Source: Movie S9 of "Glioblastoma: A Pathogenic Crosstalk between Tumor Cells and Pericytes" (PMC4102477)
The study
The authors examine how human glioblastoma (GBM) cells interact with pericytes, the contractile cells on the outside of brain capillaries, using mouse xenografts, brain slices and co-cultures, and test the role of the small GTPase Cdc42 in the tumor cells.

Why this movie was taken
It is a co-culture of isolated mouse brain pericytes, plated about 48 h earlier on a deformable laminin-coated silicone sheet, with U373 GBM cells treated with siRNA against Cdc42 (iCdc42). Contractile force can show as wrinkles in the sheet. Single panel: grey is transmitted-light DIC; magenta is, as in the related figure, Far-Red dextran loaded into the GBM cells beforehand (this caption does not restate the dye). Pericytes were not stated to be labelled. Authors' overlays: yellow arrows mark an iCdc42-U373 cell, white arrowheads a pericyte; blue and red arrowheads mark other points of interest. Frames are 10 min apart, 8 h in total. No scale bar or clock is visible in the first and last frames.

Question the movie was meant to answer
How do pericytes and Cdc42-depleted GBM cells behave, in shape, movement and contact, when cultured together?

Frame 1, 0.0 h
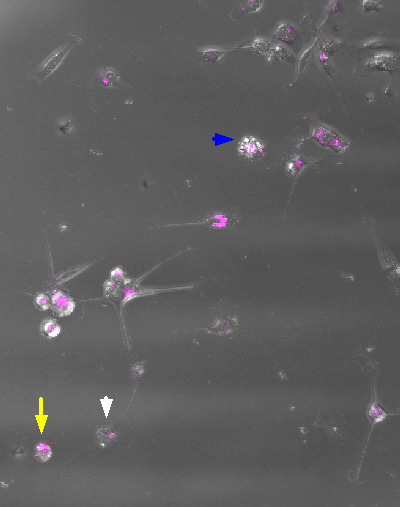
Two cell types share a soft, laminin-coated sheet. Mouse pericytes normally wrap capillaries and use actomyosin to tune their diameter, while human U373 glioblastoma cells can travel along those vessels and engage the pericytes. Cdc42 switches on actin assembly and polarity programs that, in many cells, drive filopodia and directed protrusion. Depleting it in the tumor cells asks whether they can still reach and influence pericytes, and how pericytes treat them if they cannot.

At the start, the marked iCdc42 cell is round and compact, packed with dextran and without a visible protrusion, so it is probably weakly spread. The marked pericyte lies a few cell widths away, thin and flattened, with no contact between the two, although the fine tail of a small neighboring cell already runs to the pericyte's edge. Other dextran-rich cells are rounded and clustered, some against a branched cell with long processes. The blue-marked cell is round and coarsely granular with a dextran-bright center; it could be a stressed or dying cell, or a granule-rich phagocyte already holding tumor material. Rounding is not universal, since some dextran-positive cells are elongated.

The marked pericyte already holds a small dextran spot. Earlier uptake of tumor material, transfer, leaked dye or an overlying fragment could each explain it, so dextran alone does not identify a cell. No clear wrinkles radiate from the cells, giving no evidence yet of strong contraction.

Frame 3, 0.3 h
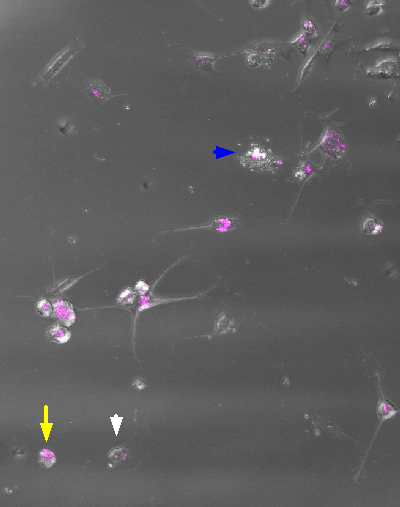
Several cells are losing or remodelling their adhesions, while the marked pair makes no contact. The iCdc42 cell stays compact and without a visible protrusion. The pericyte changes outline and shifts, but the gap does not close, so there is no sign yet of either cell homing on the other.

The blue-marked cell opens from a granular ball into a ragged patch of scattered granules within 20 minutes. That fits blebbing and breakdown of a dying cell, though rapid flattening of a granule-rich cell is possible; dextran alone cannot settle its identity.

Near the marked pericyte, a small tailed cell rounds up and leaves a faint strand behind. At the far side, an elongated cell is replaced between the last two frames by a round one, probably the same cell recoiling after adhesion failed. The branched cell's process toward the rounded cluster lengthens as its body moves away, suggesting a maintained tether. Some local drift accompanies these movements, and no clear wrinkles report strong traction.

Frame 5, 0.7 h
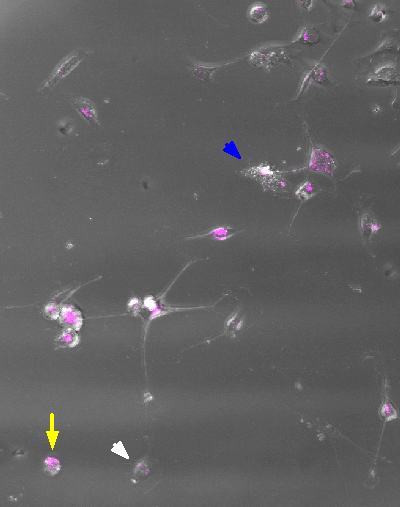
The marked pericyte is migrating while the iCdc42 cell stays put: once the shared drift is discounted, the compact tumor cell has barely moved and extends no visible protrusion, whereas the pericyte travels further off with a thin, faint margin and the gap widens. A depleted cell that cannot polarize would fit, but weak adhesion could look the same, and the pericyte's path need not be a response to it.

Stasis is not general. The large dextran-rich cell draws closer to the blue-marked cell, and a thin process now links them. That granular cell stays coherent and tapers instead of dispersing, so my earlier reading of a dying cell is weakened in favor of a granule-rich, spread living cell.

A round cell at the far side has flattened and elongated, so rounding here can be reversible. The branched cell extends a process to a small round neighbor, while the central tailed cell shortens its tail, probably by actomyosin retraction. Still no clear wrinkles appear.

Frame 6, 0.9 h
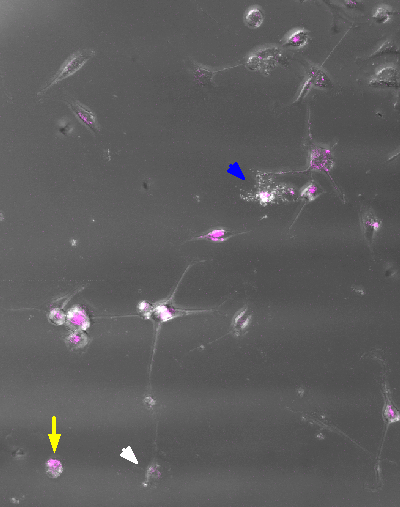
The marked pericyte keeps migrating away from the iCdc42 cell, which moves no more than the background drift and stays round, so the gap widens without any sign of pursuit. A thin strand from the branched cell, passing the small round body, now seems to reach the pericyte's edge. It could be a contact or a process lying over it.

The branched cell's body and its round companion shift toward its far-side process, which shortens and loses its fine tip, while the opposite tether to the rounded cluster persists. This fits a cell whose body is pulled along an anchored process, probably by actomyosin.

The blue-marked cell's bright center moves well beyond drift toward the small tailed, dextran-rich cell, while its granules spread into several lobes. Vesicles carried into a thin, spreading lamella would explain this and favor a living cell, though fragmentation is not excluded. Another dextran-positive cell rounds up beside a second granular cell. No clear wrinkles appear.

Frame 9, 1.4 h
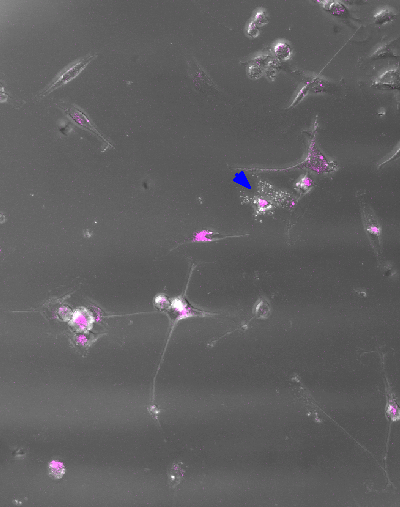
The culture now shows a probable division: a round, faintly dextran-positive cell near the far edge becomes two smaller round bodies within 10 minutes, and they stay paired. Some rounding here may therefore be mitotic rather than failed adhesion. The granular cell beside it breaks into rounded lobes, which fits blebbing, while a neighboring cell's process to it is lost.

The marked pericyte still moves away from the compact, stationary iCdc42 cell. It does so while linked to the branched cell: the strand beyond the small round body clearly runs to the pericyte's edge at 1.0 h and nearly reaches it at 1.2 h, then thins until only its near part is distinct by 1.4 h. A membrane tether or retraction fiber being drawn out by the departing pericyte would thin this way, although detachment would look similar.

Other dextran-loaded cells do polarize. The mid-field spindle cell advances with dextran packed toward its front and a lengthening tail behind, and the rounded cluster puts out thin lamellae. Incomplete knockdown, Cdc42-independent Rac activity, or dye in other cells could explain this, so the marked cell's immobility is not a general rule. The blue-marked cell keeps a coherent granular patch. No clear wrinkles appear.

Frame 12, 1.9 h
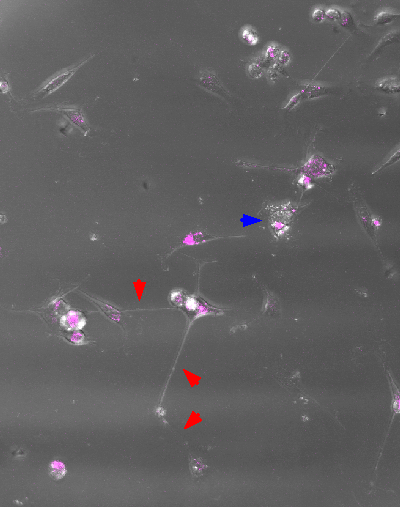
A cell is leaving the rounded cluster along its tether to the branched cell. The faintly dextran-positive cell at the cluster's edge stretches into a spindle and advances behind the thin process, so the gap shortens. The strand probably guides or anchors it, though whose membrane forms it is unclear.

The branched cell shifts further from the cluster without breaking this link, and the tip of its opposite process forks. Its long process straightens as if pulled taut. The faint strand beyond it spans to the pericyte again at 1.7 h and is only partly visible at 1.9 h, so a very thin link probably persists near the limit of detection. The pericyte keeps moving away, and the compact iCdc42 cell remains in place.

Elsewhere, the mid-field spindle cell sends out a bent leading process, and another elongated cell withdraws one end and extends the other, a polarity reversal. The blue-marked cell moves away from the large dextran-rich cell as a coherent unit, again favoring life.

The presumed daughter pair draws together into one bright, slightly two-lobed body. One daughter lying over the other would explain this, since they had been separate for about half an hour; failed cytokinesis is possible but less likely after that interval. No clear wrinkles appear.

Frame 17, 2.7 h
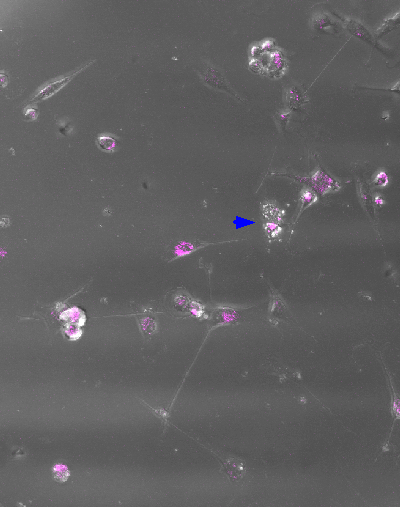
The marked pericyte is still physically linked to the branched cell while it moves away. From 2.0 h a continuous thin strand joins it to the small body at the end of the branched cell's process, and it persists and lengthens through 2.7 h. Because fainter strands have linked them since the first hour, this looks like a durable connection being drawn out. It could be a retraction fiber, a stretched membrane tether or an active process. The small body itself flattens and gains a fine extension on its far side.

The cell leaving the rounded cluster drops its rear process and compacts into an oval beside the tether. The tether still spans the gap, so it probably belongs to other cells. The branched cell's flattened body shifts away from its two round companions, one of which begins to spread.

Near the far edge, the presumed daughters separate again into two bodies, each carrying dextran, which restores the division reading. Within about 30 minutes both are drawn into the neighboring rounded cells, and the group closes into a tight rosette, suggesting cell–cell adhesion outcompetes substrate adhesion. A tailed cell retracts and rounds, and the blue-marked cell narrows. The compact iCdc42 cell stays put, with no clear wrinkles.

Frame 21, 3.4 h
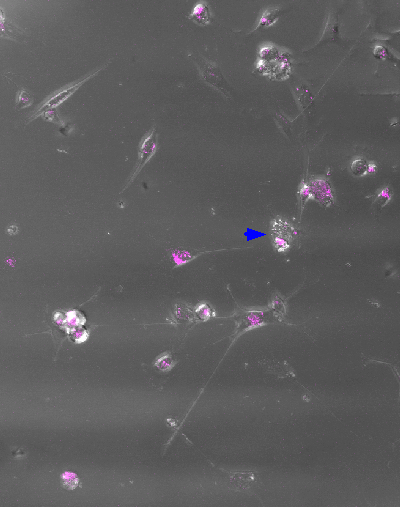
Protrusions are being built and withdrawn quickly here, but the marked pair stays apart. A round dextran-positive cell near the long isolated spindle remains compact until about 3.1 h, then draws out a long process within 20 minutes and becomes a spindle. If it is a depleted tumor cell, Cdc42 loss does not abolish polarization, though incomplete knockdown remains possible.

The large dextran-rich cell loses its branched process between 2.9 and 3.1 h and compacts, probably as adhesions release under actomyosin pull. A spread cell near it rounds up by 3.4 h against a dextran-rich body. The branched cell and a flattened neighbor move together until their edges meet.

The oval cell leaves the tether, briefly trailing a process, then rounds. The small body on the branched cell's long process also rounds, while that process extends past it. A faint strand still leads toward the pericyte, but its continuity is uncertain. The pericyte now barely outpaces drift, so its migration has slowed; the compact iCdc42 cell remains stationary, and no clear wrinkles appear.

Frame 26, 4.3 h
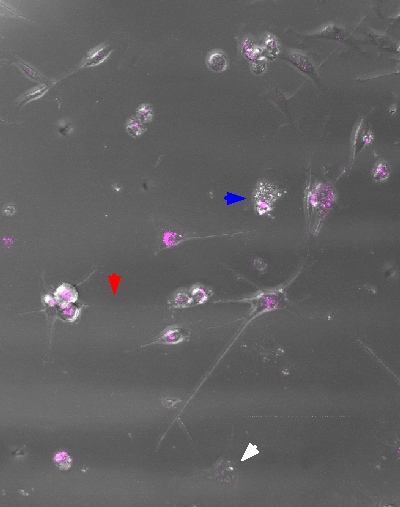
A dextran-loaded cell divides here. The isolated mid-field spindle retracts its process and rounds between 3.4 and 3.6 h, stays round until it becomes oval at 4.1 h, then forms two apposed bodies by 4.3 h, both carrying dextran. That sequence fits mitotic rounding, anaphase elongation and cytokinesis, and is stronger evidence than the pair I questioned earlier. If this is a depleted tumor cell, residual Cdc42 may suffice. A flattened cell near the rosette also rounds, but has not divided.

The tether to the rounded cluster, now red-marked, fades until no continuous strand is visible by 4.3 h. The branched cell meanwhile moves away from the cluster, so tension may have broken or detached it. The small neighbor that had met the branched cell separates and compacts, making that contact transient.

Other rounded cells respread, and the oval cell regains a process. The pericyte's faint strand is no longer discernible, and its gap to the still-compact iCdc42 cell stops widening, with no contact or clear wrinkles.

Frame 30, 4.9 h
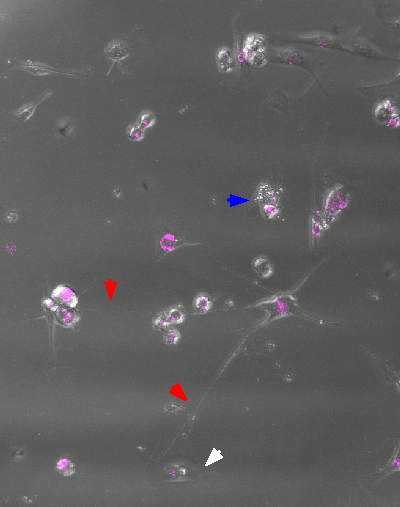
The marked pericyte has reversed course: it moves steadily toward the compact tumor cell I have been following as iCdc42, narrowing the gap by about a third. The tumor cell stays round and nearly stationary, so the approach is the pericyte's. Attraction is possible, but the same path brings it near the tip of the branched cell's long process, and chance reversal would look alike.

That process thins and fades beyond the red marker as its cell body moves away and a far-side process strengthens, consistent with tension or withdrawal of material. A dextran speck appears at its fork. The other red-marked tether was not fully lost, since a faint thread remains visible.

Two more divisions are probable: the rounded cell beside the rosette becomes two-lobed by 4.6 h, and the tapered cell near the branched cell rounds by 4.4 h, touches a neighbor, then apparently yields two smaller bodies by 4.9 h. Elsewhere, a spindle rounds abruptly against a dextran-rich cell after contact. No clear wrinkles appear.

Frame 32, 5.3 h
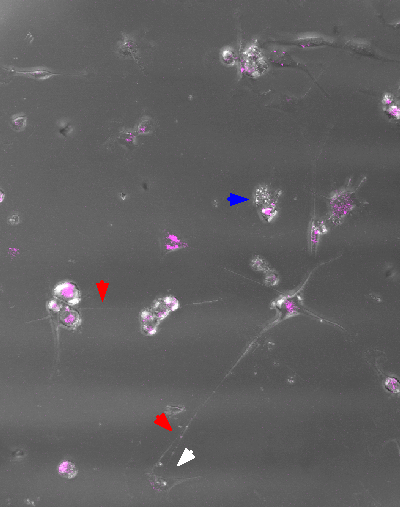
The marked pericyte has met the tip of the branched cell's long process. It keeps moving toward the compact tumor cell, and by 5.1 h its edge lies at the process tip, where it then extends a thin arm on its far side. The process looks continuous down to the pericyte, so my reading of withdrawal was premature. A dextran speck lies further along it than before, perhaps carried distally, but whether it is the same speck or passes between cells is unresolved. The compact cell still extends no protrusion.

Division continues: the round cell beside the branched cell becomes two bodies by 5.1 h. Elsewhere an isolated dextran-positive pair flattens and loosens, as daughters do when re-adhering after mitosis.

A lone rounded cell joins the three-cell cluster between 5.1 and 5.3 h, leaving a strand behind, so cell–cell adhesion again seems favored. The large dextran-rich cell instead spreads and puts out fine projections; if depleted, it retains some protrusive capacity. No clear wrinkles appear.

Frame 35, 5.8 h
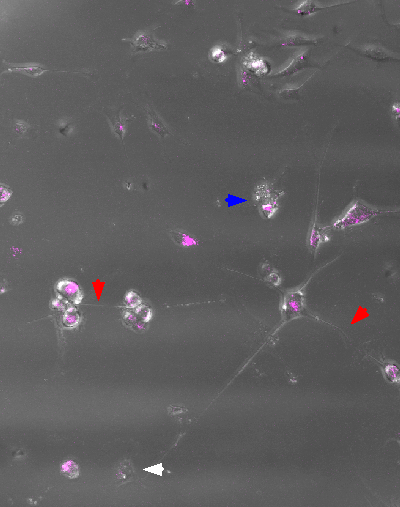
The marked pericyte moves past the branched cell's process tip and resumes its approach to the compact tumor cell, but a thin link trails behind it. It withdraws its far-side arm, draws in its outline and closes about 40% of the gap, mostly by 5.6 h. A fine thread still runs from the process to, or almost to, the pericyte's rear at 5.6 and 5.8 h, which fits adhesive contact being drawn out into a tether as the cell pulls away. The tumor cell remains round and nearly stationary, so the pericyte supplies the movement; directed attraction remains unproven.

The cell chain folds into a tight rosette and shifts toward the other rounded cluster. The tether between them grows more distinct as a beaded strand lengthens behind, suggesting traction along the tether with retraction fibers left at the rear.

The separated daughters respread as spindles, supporting the division reading. The large dextran-rich cell polarizes into a long process, so if depleted it can still establish a front. At the new red marker, the branched cell's far-side process and a rounded cell's fine projections approach without clear contact. No clear wrinkles appear.

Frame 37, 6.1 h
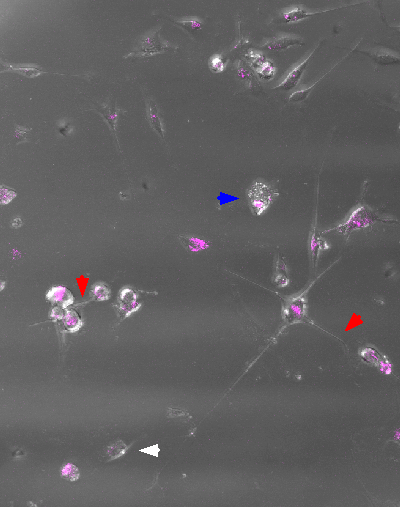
The rosette breaks apart: one cell advances along the tether to the neighboring cluster, while its companions stay behind. The separation is mostly complete between 6.0 and 6.1 h, so the cell–cell adhesion I thought was favored is reversible. The tether shortens ahead of the leading cell, as if it reels itself in or uses the strand as a track. The rear beaded strand shortens into the remaining cells, which fits a retraction fiber releasing its far end, and they extend a new ragged protrusion.

The marked pericyte's thin link to the branched cell breaks. At 6.0 h the pericyte still trails a rear thread that joins a short stretch of the old strand, but that stretch is no longer clearly continuous with the branched cell's process. By 6.1 h the pericyte is free, a branched remnant lies stranded on the sheet, and the process end has drawn up into a bead, so the strand probably carried tension until it parted. Once released, the pericyte tapers into a brighter, narrower form and moves sideways; its gap to the round, immobile tumor cell stays similar, which gives no support for homing in this interval.

The rounded cell beside the second red marker moves toward the branched cell's process with a second dextran-rich body attached; division or a neighbor entering view could explain that body. Contact with the process is not clear, and no clear wrinkles appear.

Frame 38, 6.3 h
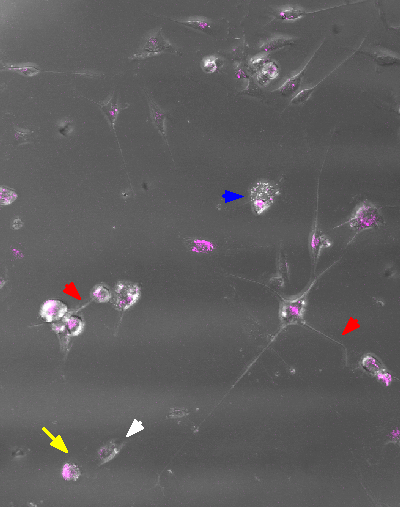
The marked pericyte has resumed its approach. It shortens the gap to the tumor cell, now marked again as iCdc42, by roughly a fifth, while that cell stays compact and nearly in place without a protrusion. The sideways step I took as weakening the case for homing was therefore brief, though one renewed approach does not prove attraction.

The rosette's separation was also transient. The two trailing cells draw in their ragged side protrusion, compact into one large granular body and touch the leading cell again, leaving a thin rear strand. Overlap or engulfment could explain the lost boundary; fusion cannot be concluded. The neighboring cluster pivots away and the tether lengthens, so the tether can stretch as well as shorten.

The large dextran-rich cell withdraws its arms and rounds, probably by actomyosin retraction. The branched cell's process at the second red marker instead grows a bent tip toward the dextran-rich pair, without clear contact. No clear wrinkles appear.

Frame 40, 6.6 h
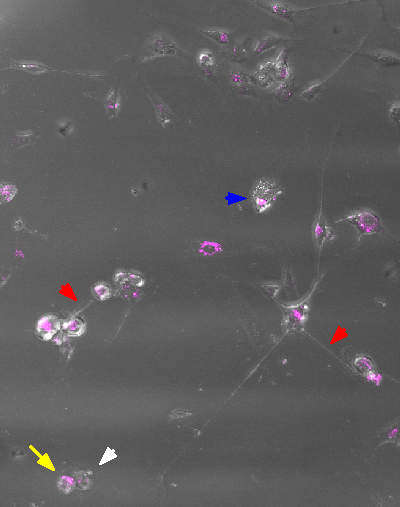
The marked pericyte completes its approach and makes first visible contact with the iCdc42 tumor cell. It arrives by 6.5 h as a tapered cell with a trailing tail, then by 6.6 h loses the tail and rounds against its partner, which fits rear release and actomyosin retraction. The tumor cell sends out no visible protrusion, so the pericyte closed the gap. The tumor cell shifts about half its width away after contact, perhaps pushed because it is weakly attached. Repeated approaches make attraction more plausible, but one encounter cannot prove it, and the boundary between the cells remains visible, so there is no sign of engulfment or fusion.

At the second red marker, the branched cell's bent process straightens and reaches the dextran-rich pair by 6.5 h, staying taut; this may be adhesion under tension, though overlap is possible. The merged granular body near the tether shows two lobes again, which argues against fusion. No clear wrinkles appear.

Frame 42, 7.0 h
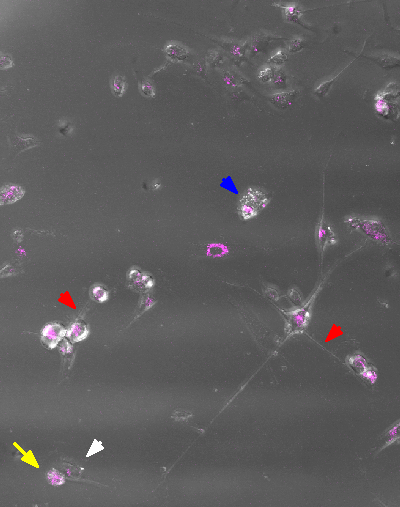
The marked pericyte stays in contact with the iCdc42 cell but stops being round: it flattens beside its partner over about 20 minutes, which fits renewed adhesion and lamella formation. By 7.0 h a thin process points away from the contact, probably the pericyte's, although the tumor cell could own it. The tumor cell is still compact and shifts by most of its width in the last 10 minutes as the pericyte spreads, so being pushed or dragged is likelier than its own crawling. There is no sign of engulfment.

Near the tether, the leading cell loses contact again. The trailing mass resolves into two bright lobes and a separate dextran-bearing spindle, so overlap had hidden distinct cells, further against fusion.

Elsewhere, the presumed daughters lose their spindle shape and round between 6.8 and 7.0 h, while the large dextran-rich cell re-spreads. The branched cell keeps its taut strand at the second red marker. No clear wrinkles appear.

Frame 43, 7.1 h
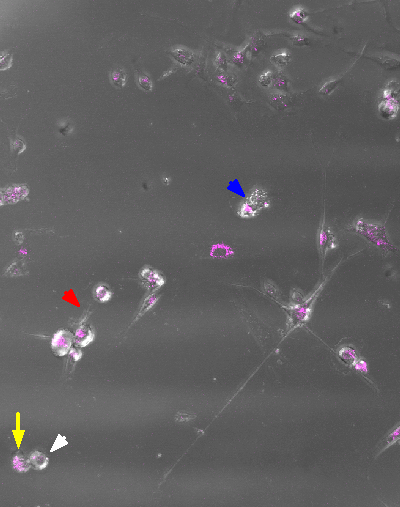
The pericyte and the iCdc42 cell now travel as a unit. Within 10 minutes both move nearly two cell widths, against the slight background drift and still touching, while the pericyte loses its thin process and rounds up again. The displacement is away from where that process pointed, so release of a stretched rear anchor, with actomyosin recoil, probably launched the pair. Passive sliding of two weakly attached cells is also possible. The tumor cell remains compact with no visible protrusion, which supports its being pushed or carried. The boundary between them persists, without engulfment.

The dextran-rich pair beside the branched cell is drawn toward it: their strand shortens by roughly a quarter to a third and a thin tail trails behind. This favors a load-bearing adhesion over simple overlap, although the pair could be crawling along the strand. Near the first red marker, the tether no longer clearly reaches the isolated round cell. No clear wrinkles appear.

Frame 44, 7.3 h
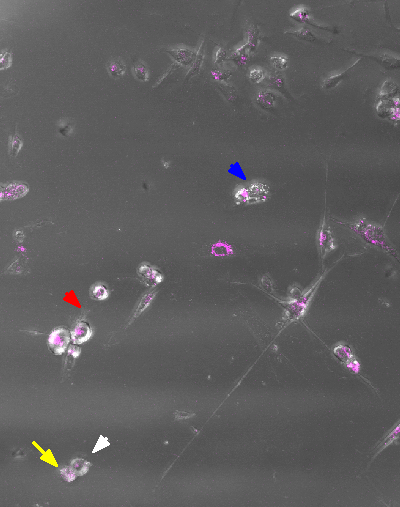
The pericyte and iCdc42 cell reverse and come back. Still touching, they move about two and a half cell widths in 10 minutes, undoing the previous outward step and ending only about half a cell width from where they were at 7.0 h; neighboring cells do not make this excursion. The tumor cell was in front on the way out and the pericyte is in front on the return, with little change in their arrangement, so neither "pushed" nor "towed" describes both steps. A weakly attached, compact pair swinging on a remaining anchor or carried by the medium fits best, although crawling by the pericyte is possible.

Over the same 10 minutes the tumor cell's dextran signal falls to roughly half its earlier level, while other dextran-loaded cells stay steady, and its smooth round outline turns ragged. Dye escaping from a damaged cell would explain both, and would fit attack by the pericyte, but a cell tilted or lifted out of focus by its partner would also dim. The boundary between the cells persists, without clear engulfment.

The dextran-rich pair is no longer drawn toward the branched cell: their strand stays taut at nearly constant length, so the pull has stalled. Near the first red marker, the dextran-bearing spindle backs away from the lobed body. The large dextran-rich cell extends a longer arm, while the blue-marked cell swings its lobes side by side and shifts beyond drift, still coherent. No clear wrinkles appear.

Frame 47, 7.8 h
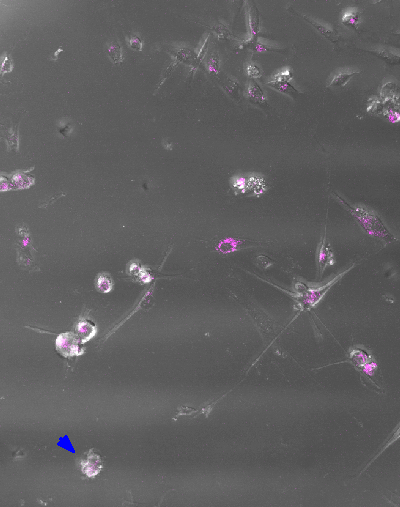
The pericyte and iCdc42 cell stop travelling and merge in appearance. They already overlap at 7.5 h but remain two bodies through 7.7 h, moving less than a cell width. By 7.8 h they form one lobed, granular mass with dextran spread through it and no clear boundary. My repeated reading of no engulfment is therefore weakened: pericytes can be phagocytic in other settings, so the pericyte may be engulfing its passive partner. Close overlap, blebbing or fusion would look similar, and earlier boundaries here have reappeared. The blue marker has moved from the mid-field granular body to this mass, so the authors may see a similar fate, but that proves no mechanism.

The branched cell's long process loses its distal anchor between 7.7 and 7.8 h and recoils to a frayed end beside a flat patch, consistent with stored tension. The ring-shaped dextran-rich cell re-extends processes, and the dextran-rich pair gains a side process, so protrusion continues elsewhere. No clear wrinkles appear.

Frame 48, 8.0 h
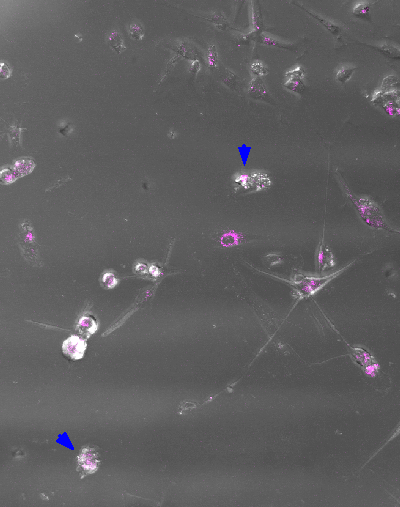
The pericyte and iCdc42 cell remain one lobed, granular mass with dextran at its core and no boundary, now for a second frame. Its dextran signal, about half the earlier level since 7.3 h, recovers to roughly three quarters, so at least part of that dimming was probably a change in height or focus and not lost dye. Persistence makes brief overlap less likely and fits engulfment by the pericyte, but fusion, tight apposition or a dying, blebbing pair would look alike. The authors mark both this mass and the mid-field granular body, whose dextran-bright part still abuts a granular part. It may be a similar pairing, though its origin was not resolved here.

The branched cell's recoiling process gathers into a bead, with a thin dextran-speckled thread still reaching the flat patch, so my reading of complete distal release was too strong. Its strand to the dextran-rich pair stays taut as that pair compacts.

Near the former tether, the lobed body resolves into two round cells, and a fine strand links them to the isolated round cell. Contact and rounding thus remain dynamic, with no clear wrinkles reporting strong traction by the end.

